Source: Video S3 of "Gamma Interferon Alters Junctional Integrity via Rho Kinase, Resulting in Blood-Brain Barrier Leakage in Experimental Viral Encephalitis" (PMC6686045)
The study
The authors infect neonatal mice with reovirus and examine the brain vasculature. In cultured mouse brain endothelial cells (bEnd.3 line) they test what interferon gamma (IFN-γ) does and whether Rho kinase (ROCK) is involved.

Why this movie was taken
It is the combined-treatment condition of a live-imaging set; companion movies show vehicle and IFN-γ alone. Cells plated confluent were treated for 24 h with IFN-γ plus the ROCK inhibitor Y-27632 (ROCKi), then given fresh medium with the same treatment and SiR-Actin, a live stain for the actin cytoskeleton (white; brighter means more labelled actin). Confocal imaging, one frame every 3 min for 36 min. Three separate samples were filmed; the printed labels run from "IFNg + ROCKi #1" (first frame) to "#3" (last frame). With 39 frames, they probably play one after another, 13 frames each, the clock restarting at 0 mins, so a change of field would be a change of sample. Scale bar 50 µm.

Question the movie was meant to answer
How do the actin fibres and the contacts between cells behave over 36 min when IFN-γ is given together with a ROCK inhibitor?

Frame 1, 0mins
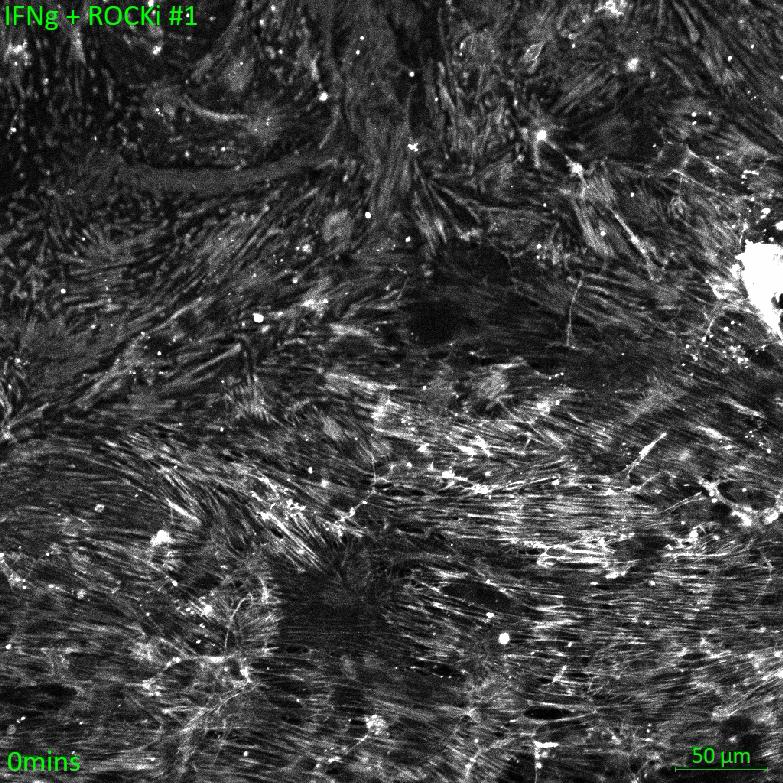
These are bEnd.3 brain endothelial cells, grown as a flat sheet that models the lining of brain capillaries. In such cells, VE-cadherin and tight-junction proteins such as claudin-5 seal neighbours together and are anchored to actin at the cell edge, while stress fibres, actin bundles carrying myosin II, pull on those contacts. ROCK raises this pull by keeping myosin light chain phosphorylated, and through LIM kinase it also protects filaments from cofilin. The experiment asks whether IFN-γ acts on fibres and contacts through ROCK; if so, cells that also receive Y-27632 should stay calm and joined.

After 24 h of both drugs, the sheet is largely continuous. Its most doubtful spot is a dark patch about 45 µm long among the lower-left bundles, still crossed by faint fibres, so it could be a thin cell or an early gap. Stress fibres have not disappeared: SiR-Actin shows dense parallel bundles, aligned over several cell widths in the lower half and finer, shorter and swirling above. ROCK inhibition has therefore not abolished bundling; formins, other myosin kinases or incomplete inhibition could sustain it. Thin, beaded actin lines crossing the fibres are probably cell borders or slender protrusions. Smaller dark ovals could be nuclei or tiny openings, and the intensely labelled mass is probably a rounded, dying cell. Tension and stability cannot be judged from one frame.

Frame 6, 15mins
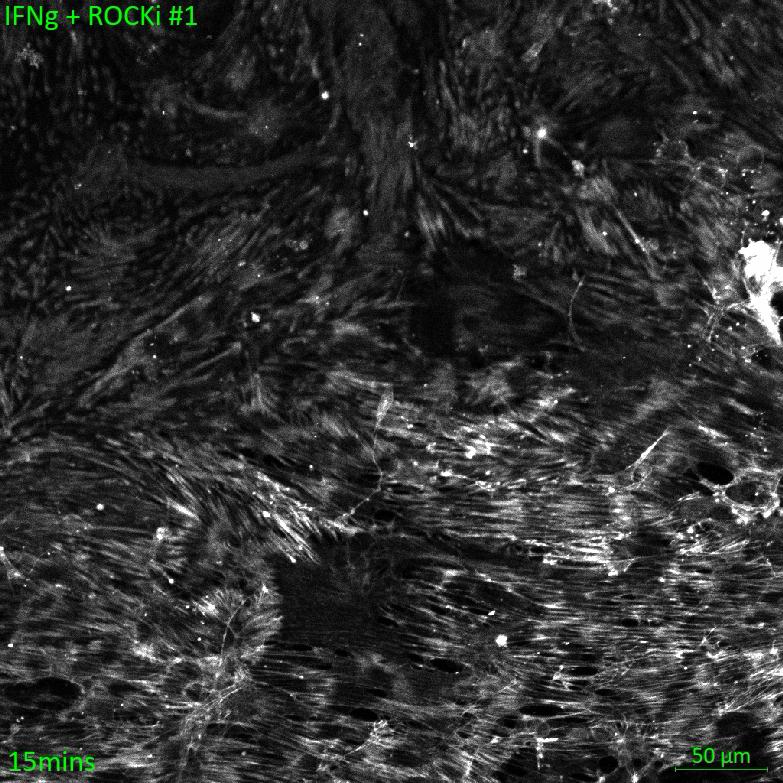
The sheet stays joined and its stress fibres hold their alignment over 15 minutes: the same bundles run in the same directions, with no coordinated contraction or broad separation of cells. That fits low contractile pull under ROCK inhibition, although force is not measured here. SiR-Actin dims while the fibre pattern persists, but unevenly, losing about 40% in the upper half and only about 20–25% in the lower. A tilt or drift in focus, perhaps with bleaching, explains that better than filament loss.

The contacts are not perfectly static. Beside a branched, actin-rich border, a dark oval opens within 3 minutes and widens to nearly 20 µm. The long patch among the lower-left bundles also broadens, from about 14 to 23 µm across, and darkens into a smooth-ended opening some 42 µm long, with a few thin actin strands still spanning it. Growth of this kind argues against nuclei, one of the earlier readings. Each could be a gap between cells or a hole through a thin cell; in other endothelial cells, lowering RhoA activity allows such holes to open [PMC5490010]. Several smaller ovals become clearer too, and focal drift may reveal some of them. None has spread into a large rupture.

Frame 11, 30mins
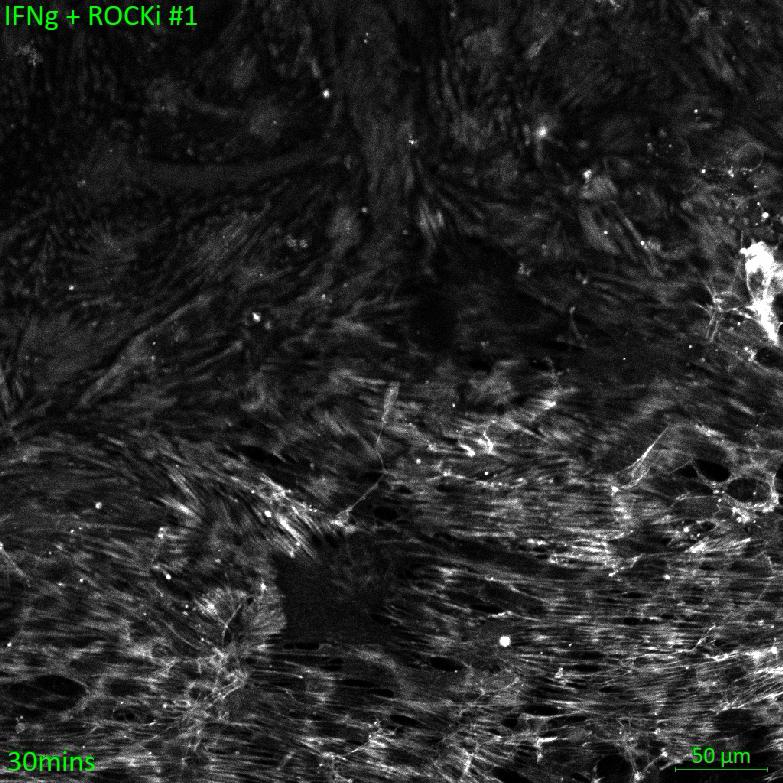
The sheet remains joined and its stress fibres keep their direction between 15 and 30 minutes, so neither bundle collapse nor a wave of contraction has developed. SiR-Actin dims further with the fibre pattern intact, which still favours bleaching or drift over actin loss.

The opening beside the branched border has stopped growing: it stays just under 20 µm wide, with a thin actin strand separating it from a smaller gap. The actin-edged loop next to it becomes darker inside, and small rimmed ovals appear just below by 18 minutes and persist. Actin at these rims may resist further spreading, as cables do around holes in other endothelial cells, while low ROCK activity could leave too little pull either to tear the gap wider or to purse it shut. Nearby, a straight actin edge loosens into a fan, probably a cell margin unfolding or ruffling. Remodelling is therefore local, without the sheet coming apart.

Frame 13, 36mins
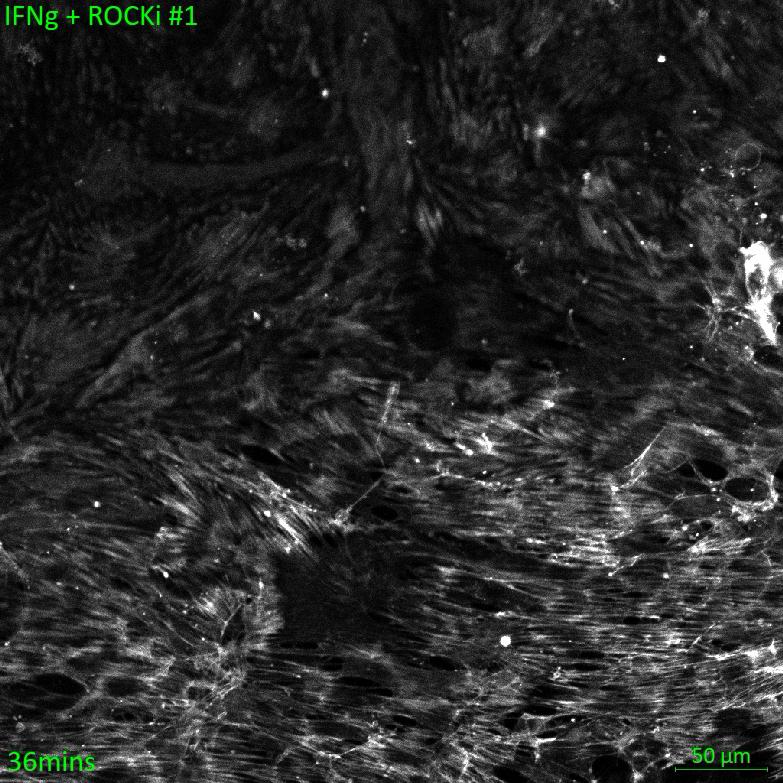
The sheet ends this first run still joined and still bundled: between 30 and 36 minutes the stress fibres keep their places and directions, and the borders neither pull apart nor visibly tighten. The opening beside the branched border stays just under 20 µm wide, with the thin actin strand still spanning it. A hole that neither spreads nor closes suggests that tension around it is balanced or weak, as expected with ROCK inhibited, though only the IFN-γ-alone companion can show whether the inhibitor is responsible.

Several dark slits between the parallel bundles look sharper at 36 minutes, while SiR-Actin looks slightly stronger than at 33 minutes. Such a joint change suggests a focal shift rather than cells separating, and adds weight to drift in the earlier dimming. The broad, fibre-poor patch in the lower half is greyer than the openings and carries faint filaments near its edges, so it is probably a thin cell with few bundles rather than a rupture.

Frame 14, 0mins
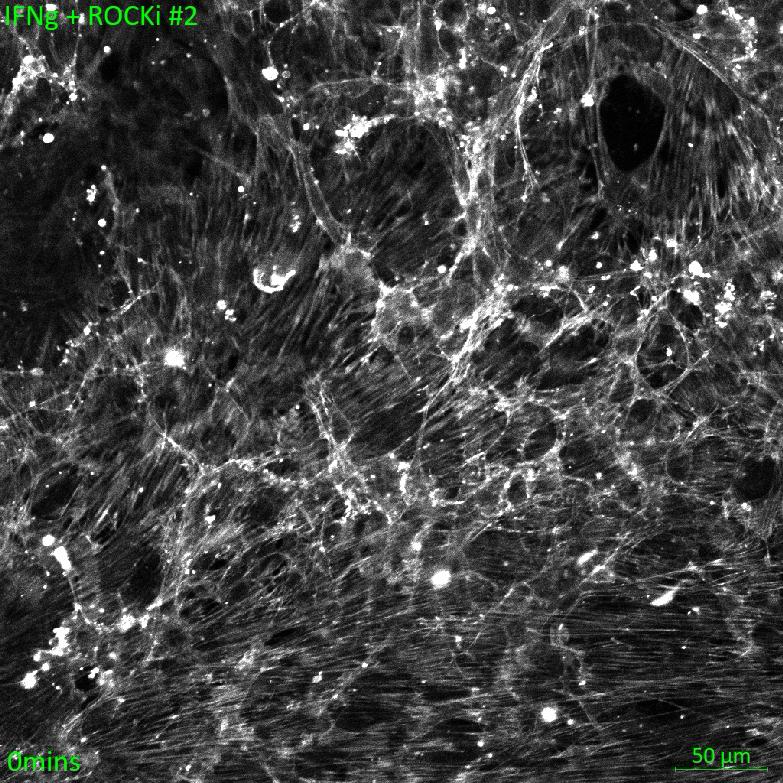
This is a second culture, so nothing here grew out of the first. After the same 24 h treatment, its cells again form a largely continuous sheet crossed by parallel stress fibres, which makes bundles persisting despite Y-27632 a repeatable feature rather than a quirk of one dish. The actin is arranged differently, though: thick, branching SiR-Actin-rich cords run between fibre-bearing areas, probably where cell margins meet, overlap or ruffle, and many bright blobs sit along them, perhaps blebs or remains of dying cells.

The sheet also has one clear opening, roughly 35 by 50 µm, much larger than the first sample's. It is nearly free of actin signal, and fibres curve around its smooth rim, as expected of a real gap whose edge bears some tension. ROCK inhibition therefore does not guarantee complete closure. The gap could be left from plating, cell loss or earlier retraction; whether it widens, holds or closes will show how active its edge is.

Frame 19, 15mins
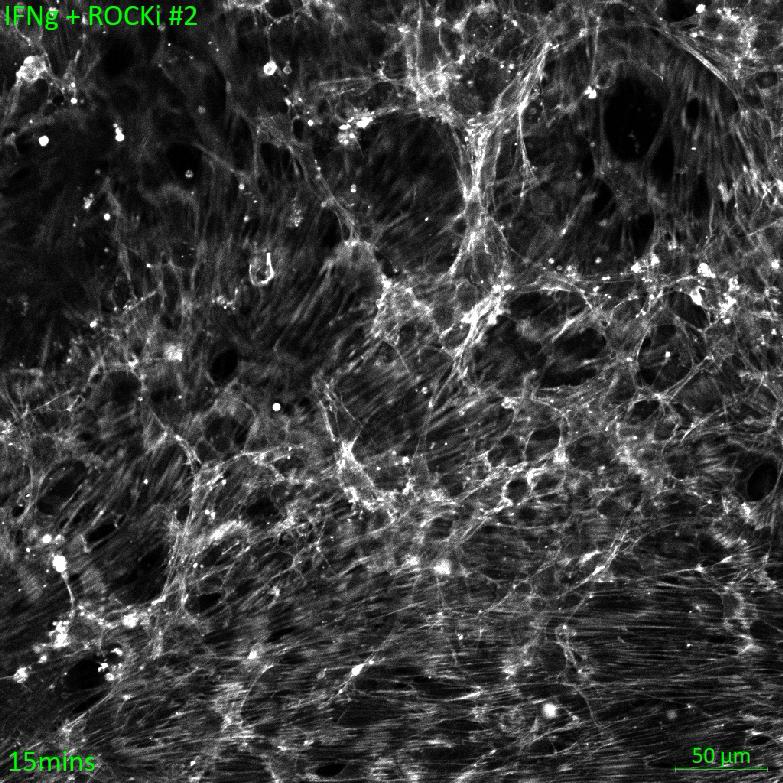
Small openings are forming in this second sheet while its overall architecture holds: the parallel stress fibres keep their directions, the thick cords stay in place, and no wave of contraction pulls the cells apart. Two dark ovals among the fibres in the left half, mere slits at the start, are clear by 3 minutes and enlarge, one to about 12 by 20 µm and the one farther up to roughly 18 by 23 µm. A third, beside the blob-rich cord near the lower left, grows from under 10 µm to about 17 by 26 µm. Because they emerge gradually at separate places while neighbouring fibres stay visible, focal drift alone is a poor explanation. They repeat the first sample's openings, probably as tunnels through thin cells or gaps at margins, though barrier leakage is not shown.

The large gap, by contrast, has begun to shrink: its actin-free area falls by about 15% as the cell-covered margin creeps inward. Slits between the fibres beside and below it meanwhile widen into openings about 10 µm across and 20–25 µm long, so cytoplasm may be shifting around the gap rather than simply being lost. Elsewhere, near the left oval, a thick actin crescent thins into a U-shaped loop, probably a ruffle or bleb remodelling.

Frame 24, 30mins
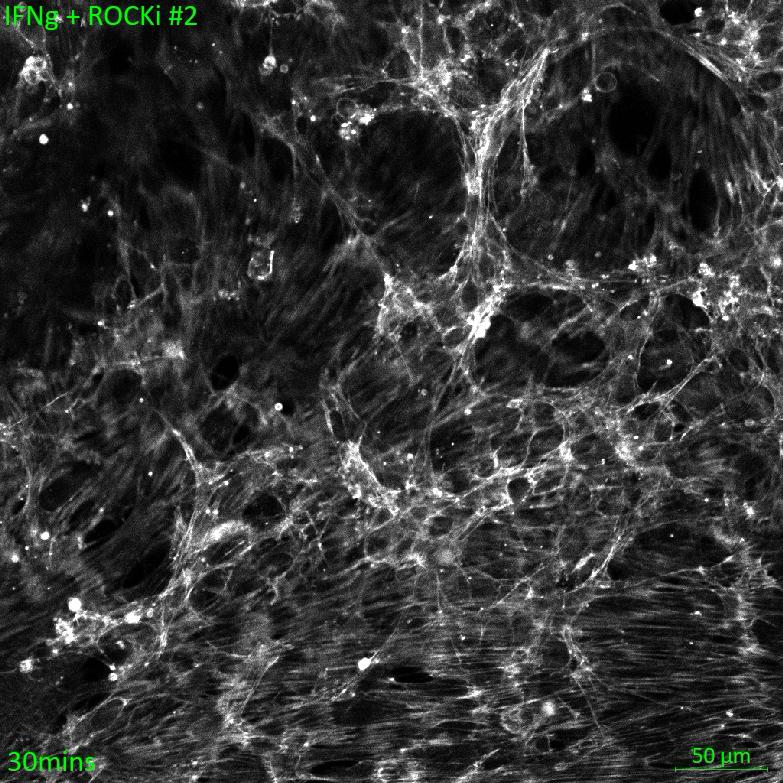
Openings in this sheet can close as well as form. Near the right edge of the field, a rimmed hole roughly 20 µm wide still holds a faint actin outline at 18 minutes, then fills with fibre-bearing cytoplasm, while focus nearby stays good. The large gap is closing too: since 15 minutes it has shrunk by about a quarter more, to some 26 by 39 µm, as its rim moves in. In other endothelial cells, Arp2/3-driven lamellipodia reseal tunnels through the cell [PMC5490010]; a similar protrusive repair, needing little ROCK, is plausible at both sites. The gap's rim is blurred, so its exact edge is uncertain, but blur alone would hardly move it so far.

Other openings grow. The slit to the right of the large gap becomes a smooth-edged opening about 15 by 32 µm, and the upper-left oval reaches about 20 by 30 µm, while the oval below it holds near 12 by 20 µm. The stress fibres keep their directions. Some pulling or recoil remains, because a stalked blob on the lower-left cord holds still until 18 minutes, then snaps back about 15 µm by 21 minutes and settles against the cord, probably a retracting fibre or tethered cell remnant. The central cord also condenses into a compact actin-rich clump. Remodelling is local and two-way, without collective contraction.

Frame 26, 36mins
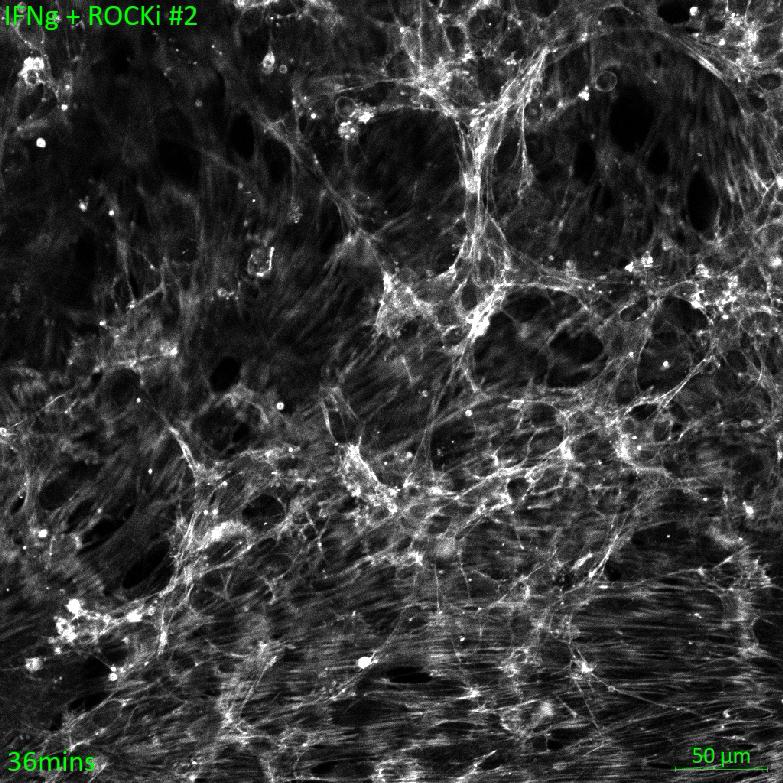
The second sheet ends its run joined and bundled, but actin at one site shortens abruptly. In the lower right, a loose, branched strand, probably a cell margin or slender protrusion, still has its elongated form at 30 minutes, is drawn together by 33, and by 36 minutes is a compact SiR-Actin-rich node with thin lines radiating from it. Such speed suggests released or remaining local tension, as with the earlier stalked blob: incompletely blocked ROCK or other myosin kinases could supply it. The surrounding stress fibres keep their directions, so the pull does not spread.

The large gap goes on closing, to about 24 by 35 µm, roughly half the area it had at the start, so its edge is advancing rather than sitting at force balance. Its neighbours diverge: the right-hand opening holds near 15 by 31 µm, the slit just beside the gap narrows slightly, and the one on its left widens to about 10 by 24 µm. The left oval stays near 12 by 20 µm. Dark slits among the dim fibres at upper left become clearer, but focus changes there too, so new openings are uncertain. Across 36 minutes this culture has remodelled more than the first, with openings both forming and closing, yet without collective contraction.

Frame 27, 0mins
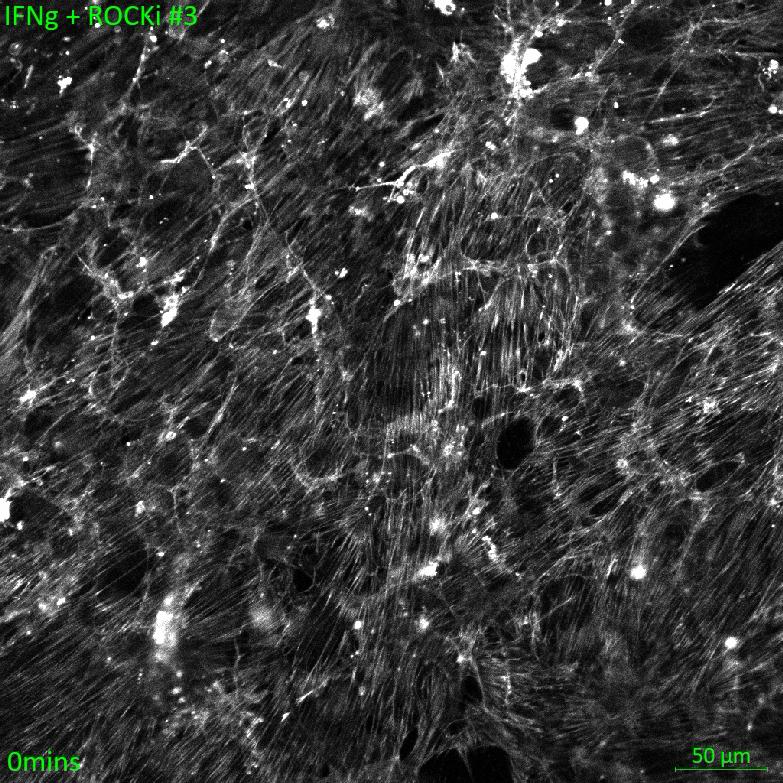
This third, independent culture also keeps a largely joined sheet rich in stress fibres after 24 h of IFN-γ plus Y-27632, so bundles surviving ROCK inhibition now appear in all three samples. The fibres run in parallel within neighbouring groups of cells but turn between groups, nearly upright in the centre and oblique on either side, so alignment is local. Thin, branching SiR-Actin-rich lines, probably cell margins or protrusions, replace most of the second sample's thick cords; the bright blobs are probably blebs or dying cells.

Joining is again incomplete. A nearly actin-free gap at the right edge of the field spans at least 60 µm. Long bundles run along its lower margin, which may help that edge bear tension, while its upper margin is thinner. Another gap at the bottom is crossed by a slender actin strand, probably a remaining tether between cells. An oval about 20 by 28 µm in the centre could be a smaller gap or a hole through a thin cell. All were present before filming, so their cause is unknown.

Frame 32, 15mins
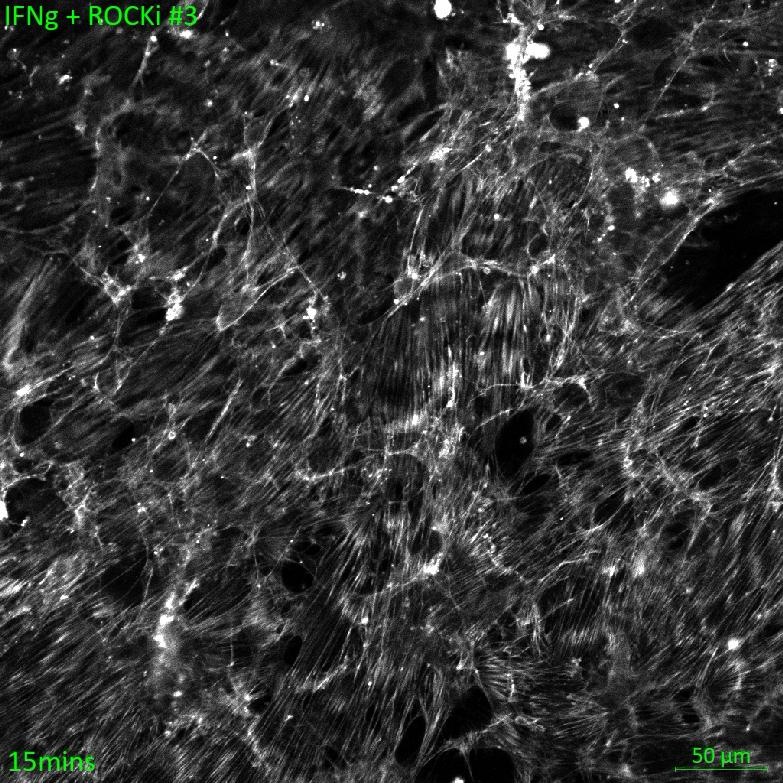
The third sheet is loosening locally while staying joined overall. At the bottom of the field, two small openings above the tethered gap enlarge over 15 minutes, one to about 18 by 35 µm. Fibre-bearing strands remain between them, so cytoplasm probably withdraws from between better-anchored bundles. The central opening lengthens from about 28 to 35 µm and becomes more pointed. At lower left, an irregular dark spot rounds into a hole almost 20 µm across, and a smaller one appears beneath it by about 9 minutes. This gradual growth resembles that in the first two cultures and fits cell-edge retraction or widening tunnels through thin cells.

Stress fibres keep their directions and the large gap at the right edge barely changes, so there is no sheet-wide contraction. Fibres at upper left blur, and focal drift may account for some newly visible slits. Weakened contractility could let membrane recede, but it need not be the cause: in the companion movie of IFN-γ alone, similar smooth-edged openings appear and widen further, while the stress fibres visibly shift. ROCK inhibition thus fails to prevent local opening rather than clearly producing it.

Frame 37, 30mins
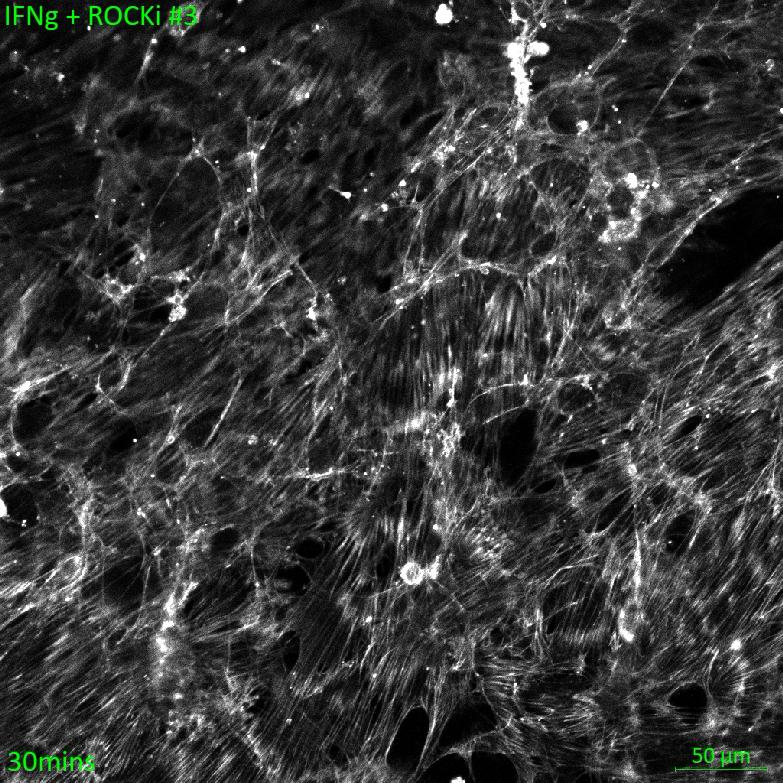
The third sheet keeps remodelling in both directions: cytoplasm withdraws at some sites and probably spreads back at others, without a sheet-wide pull. At lower right, two small dark slits enlarge and merge into one smooth-edged opening about 18 µm across by 30 minutes, and the left-hand opening above the tethered gap widens to about 16 by 35 µm. Its right-hand neighbour stops growing by 18 to 21 minutes, and its upper part turns greyer and more fibrous, so it may be starting to reseal. The round hole at lower left stays open at nearly 20 µm, and a second one above it has rounded to about 10 by 18 µm. The central opening changes little now.

Cells also build new actin structures. Beside the blobs near the right-hand gap, a broad SiR-Actin-rich patch grows from about 21 minutes, probably a ruffle or small lamellipodium, which Rac and Arp2/3 could drive with little ROCK. Below the centre, an irregular clump gathers into a ring about 13 µm across between 24 and 30 minutes; it could be a curled ruffle, a bleb or a contracting rim. At lower right, diffuse actin draws together into a dense, hooked strand more than 50 µm long, probably a cell margin folding or contracting. Most stress fibres keep their directions, and the right-hand gap stays put.

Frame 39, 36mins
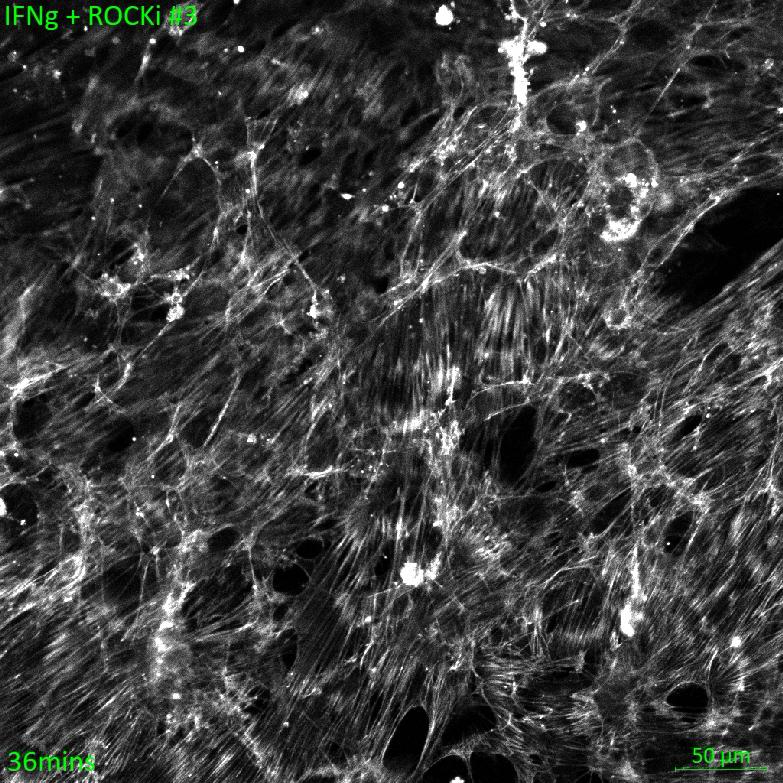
The third sheet ends its run joined and stress-fibre-rich, with only local actin structures and small openings still changing. At lower left the round hole, just under 20 µm across, and the smaller one above it both hold, their smooth rims fitting actin under modest tension. Above the tethered gap, the right-hand opening shrinks by about 15%, as if partly resealing, while its left-hand neighbour still edges wider.

Protrusions meanwhile condense. The ring fills into a compact SiR-Actin-rich blob, favouring a folding ruffle or bleb over a hole with a contracting rim. The hooked end of the lower-right strand also compacts, and the patch beside the right-hand gap tightens into a crescent. Residual myosin activity or membrane folding could do this. The central and right-hand gaps hold.

Across all three cultures, fibres keep their directions without collective contraction, yet openings form and some close. The treatment therefore does not freeze contacts. It does look calmer than the companion movie of IFN-γ alone, where local actin shifts are mostly larger and openings take up more new area, which fits Y-27632 lessening IFN-γ's effect; each condition has only three cultures.

